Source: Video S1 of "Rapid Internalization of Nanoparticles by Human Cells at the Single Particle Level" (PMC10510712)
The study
The authors expose living human embryonic kidney (HEK) cells to fluorescent carboxylated polystyrene nanoparticles (40, 100 or 200 nm) in serum-containing medium. They follow single particles at the outer cell membrane by live-cell microscopy, recording how long each stays there and what it does next.

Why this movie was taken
It is an example from the slower confocal series, used to show how single particles are followed relative to the membrane. Red is the membrane dye CellMask Orange, which can also mark membrane inside cells; cyan is nanoparticles. The particle dispersion stays on the cells during imaging, so particles may be outside, on or in cells. The white arrow should mark the particle or site of interest. Single panel, 5 frames, about 15 s apart; printed clock from 0.00 to 61.32 s. Scale bar 5 µm. Particle size is not stated in the available text; HEK cells are assumed from the context. The series imaged three thin focal planes (about 0.9 µm in total); how they are displayed here is not stated.

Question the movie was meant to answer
Where is the indicated particle relative to the outer cell membrane in each frame, and does this change over time?

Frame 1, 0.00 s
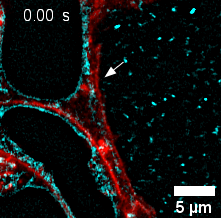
These HEK cells meet a serum-containing medium full of carboxylated polystyrene nanoparticles across their plasma membranes. In such medium, particles normally acquire a protein corona, diffuse to the cell surface, and then either detach or stay bound. Some of those that stay are taken up by endocytosis, when the membrane wraps them into a vesicle. The experiment asks which course an individual particle takes, and how long it lingers.

CellMask traces the contact between neighbouring cells and the free margin facing open medium; its bright internal patches may be endocytosed membrane. In the medium, scattered spots and short streaks fit particles diffusing during the scan. Inside the cells, the particle channel instead forms a fine network and thin rims around large, smooth, dark ovals, probably nuclei. That pattern resembles endoplasmic reticulum and nuclear envelope more than separate particles, so it may be dye leached from the polystyrene, or autofluorescence, and cannot be counted as uptake.

The arrow tip lies in medium, a little under 1 µm outside the free margin. No distinct particle sits there or on the adjacent membrane, only faint signal nearby, so binding is not yet shown. The brighter spot at the arrow's tail is farther out in the medium.

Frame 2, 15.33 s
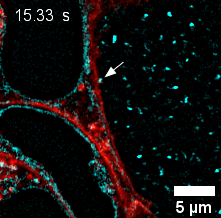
A nanoparticle has reached the outer membrane at the indicated site. A compact spot now lies just inside the arrow tip, on the outer edge of the CellMask-labelled margin and partly overlapping it, where no distinct particle was visible before. The contact was therefore made within the last 15 s. It may be adhesion, probably through corona proteins or the polystyrene surface meeting membrane components, but one frame cannot separate that from a brief encounter. A freely diffusing particle of these sizes can travel many micrometres between frames, so its origin is unknown, and it need not be the spot seen at the arrow's tail.

In the medium the particles are completely rearranged, as diffusion predicts, while the intracellular network and nuclear rims largely persist, supporting their reading as cell structure. CellMask-bright bodies have changed position within the cytoplasm, probably endosomes moving or entering focus. Nothing shows uptake of the indicated particle.

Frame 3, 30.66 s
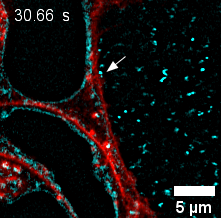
The indicated particle probably remains held at the outer membrane rather than returning to the medium. A compact spot again touches the outer edge of the CellMask margin, inside the repositioned arrow tip but nearly 1 µm farther along the cell edge. If it is the same particle, as the arrow implies, that step is far shorter than free diffusion would usually allow over 15 s, so loose tethering, sliding along the surface or movement of the membrane itself is plausible. The cell outline has also shifted slightly.

Identity is not certain: other spots now lie along this margin, one just to either side, so exchange for a new arrival could look the same. The spot is still on the medium side, with no sign of internalisation.

Deeper in the cytoplasm, compact particle-channel signal overlaps two CellMask-bright bodies. These may be endosomes carrying particles taken up earlier, though leached dye or autofluorescence remains possible.

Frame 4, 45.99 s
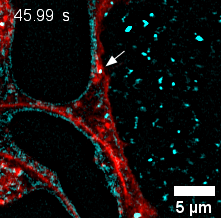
The indicated particle may now be passing from the outer surface into the cell's edge. The compact spot lies roughly half a micrometre inside the free margin and overlaps intense CellMask signal, whereas it previously touched the margin from the medium side. The upper cell's edge and nuclear rim have both shifted outward by about 0.6 µm while the spot has barely moved, so its position has changed relative to the cell. The steep part of the contact and the neighbours below shifted the same way, by about 0.3–0.5 µm. Some of this may therefore be a shared displacement of the cells or sample, and the movement does not by itself show membrane advancing around a held particle.

A forming endocytic pit or new vesicle would fit, since membrane wrapped around a particle would concentrate CellMask beside it. However, the CellMask-rich material is a streak over 3 µm long along the edge, with its brightest part at the spot. That is far larger than a pit around one particle of 200 nm or less, so a membrane fold, or older endosomes gathered in the thin rim of cytoplasm, is at least as likely. Internalisation is suggested, not shown.

The neighbouring spots have left this margin. Deeper in the cytoplasm, a compact particle-channel spot and a CellMask-bright body now lie about 1 µm apart; if they are one of the earlier overlapping pairs, the case for particle-filled endosomes is weaker.

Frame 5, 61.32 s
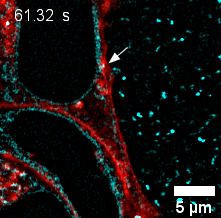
The indicated particle has probably stayed with the cell rather than returning to the medium. A compact spot still lies in CellMask-rich material, roughly 0.7 µm inside the free margin, after moving about 0.4 µm outward and 0.6 µm along the edge. The upper cell's margin and nucleus have shifted outward by about 0.5–0.6 µm while the steep part of the contact with the lower cell has followed by only about 0.2 µm. Most of that shift is therefore movement of the upper cell rather than of the whole sample, and the cell probably carried the particle outward.

Two consecutive frames inside the margin keep a deep pit or new vesicle possible. However, the spot still coincides with a CellMask streak more than 2 µm long instead of lying clear of labelled membrane, as a particle on a fold also would. It is also dimmer and touches the perinuclear network, so defocus or a local bright patch of that network remain possible. Apparent outside-to-inside transfer is supported; membrane closure is not shown.

Near the cell–cell contact, one CellMask-bright body now overlaps particle-channel signal, possibly an endosome. Several other particles lie just outside the margin, without proven binding.

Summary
HEK cells in particle-laden serum medium meet nanoparticles by diffusion; known courses after contact are detachment, retention at the surface, or wrapping and endocytosis. At 0.00 s the marked site had no distinct bound particle. By 15.33 s a particle lay on the outer edge of the CellMask-labelled margin, and at 30.66 s one abutted it from the medium side, nearly 1 µm farther along. Such a short step suggests tethering, although neighbouring spots make exchange possible. At 45.99 s the spot lay about half a micrometre inside the margin, within CellMask-rich material, and at 61.32 s a dimmer spot lay about 0.7 µm inside. A deep pit or new vesicle would fit, but the CellMask-rich material formed a streak 2–3 µm long, so a membrane fold or gathered endosomes would fit too. Meanwhile the upper cell's nucleus moved outward by about 1.6 µm, mostly after 30 s, and its margin and the cells below moved the same way by smaller, graded amounts. Particles in the medium rearranged completely between frames, while the intracellular network largely persisted.

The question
Partly answered. The indicated site has no distinct particle on the membrane at 0.00 s; a particle is on the outer edge at 15.33 and 30.66 s, inside the apparent margin at 45.99 s, and still inside, less distinctly, at 61.32 s. Its position relative to the membrane therefore appears to change from outside to inside, with the key step between 30.66 and 45.99 s. In both last frames the spot coincides with the brightest nearby CellMask instead of lying clear of it, so it is inside the free margin but not shown to be separated from the membrane. The 15 s gaps leave identity dependent on the arrow. The thin focal range and unstated display of the planes cannot exclude a membrane fold or an endosome moving into place. Membrane closure, and so completed internalisation, is not shown.

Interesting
First, the cells shift outward together but unequally within a minute: about 1.6 µm for the upper nucleus, about 1 µm for the steep part of the cell–cell contact, and about half a micrometre for the contact deeper in the group. The stretch of contact that seems still runs nearly parallel to the movement and cannot report it. The rim of cytoplasm beside the upper nucleus also narrows, from about 2.3 to 1.6 µm, as the nucleus gains on the margin. The unequal amounts mean real cell movement or deformation, but a shared sample drift of a few tenths of a micrometre or more cannot be excluded. I am fairly sure of the movement, unsure of its cause; fast volumetric imaging with a fixed fiducial, with and without myosin inhibition, would test it.

Second, particle-channel signal outlines a perinuclear network and nuclear rims. In the two other slow movies of this study, that channel shows only a faint diffuse haze in the cells besides the particles, so the pattern may depend on this sample or on its strongly stretched contrast. It does not trace the CellMask-bright contacts, which argues against simple spill-over. Over the cells it fades by about a quarter while the medium does not, as bleaching of a retained pool or slight defocus would give. Leached dye can gather in hydrophobic compartments and imitate particles, though leaching was negligible for the particles tested there (PMC13470744); autofluorescence is the other candidate. I am confident of the pattern, not its source; compare unexposed cells, cells given particle-free supernatant, and an ER marker.

Third, CellMask-bright bodies change position within 15 s, and some transiently overlap compact particle-channel signal. They may be endosomes, some carrying particles, with low to moderate confidence; Rab5 or Rab7 labelling, faster tracking and quenching of extracellular fluorescence would help.

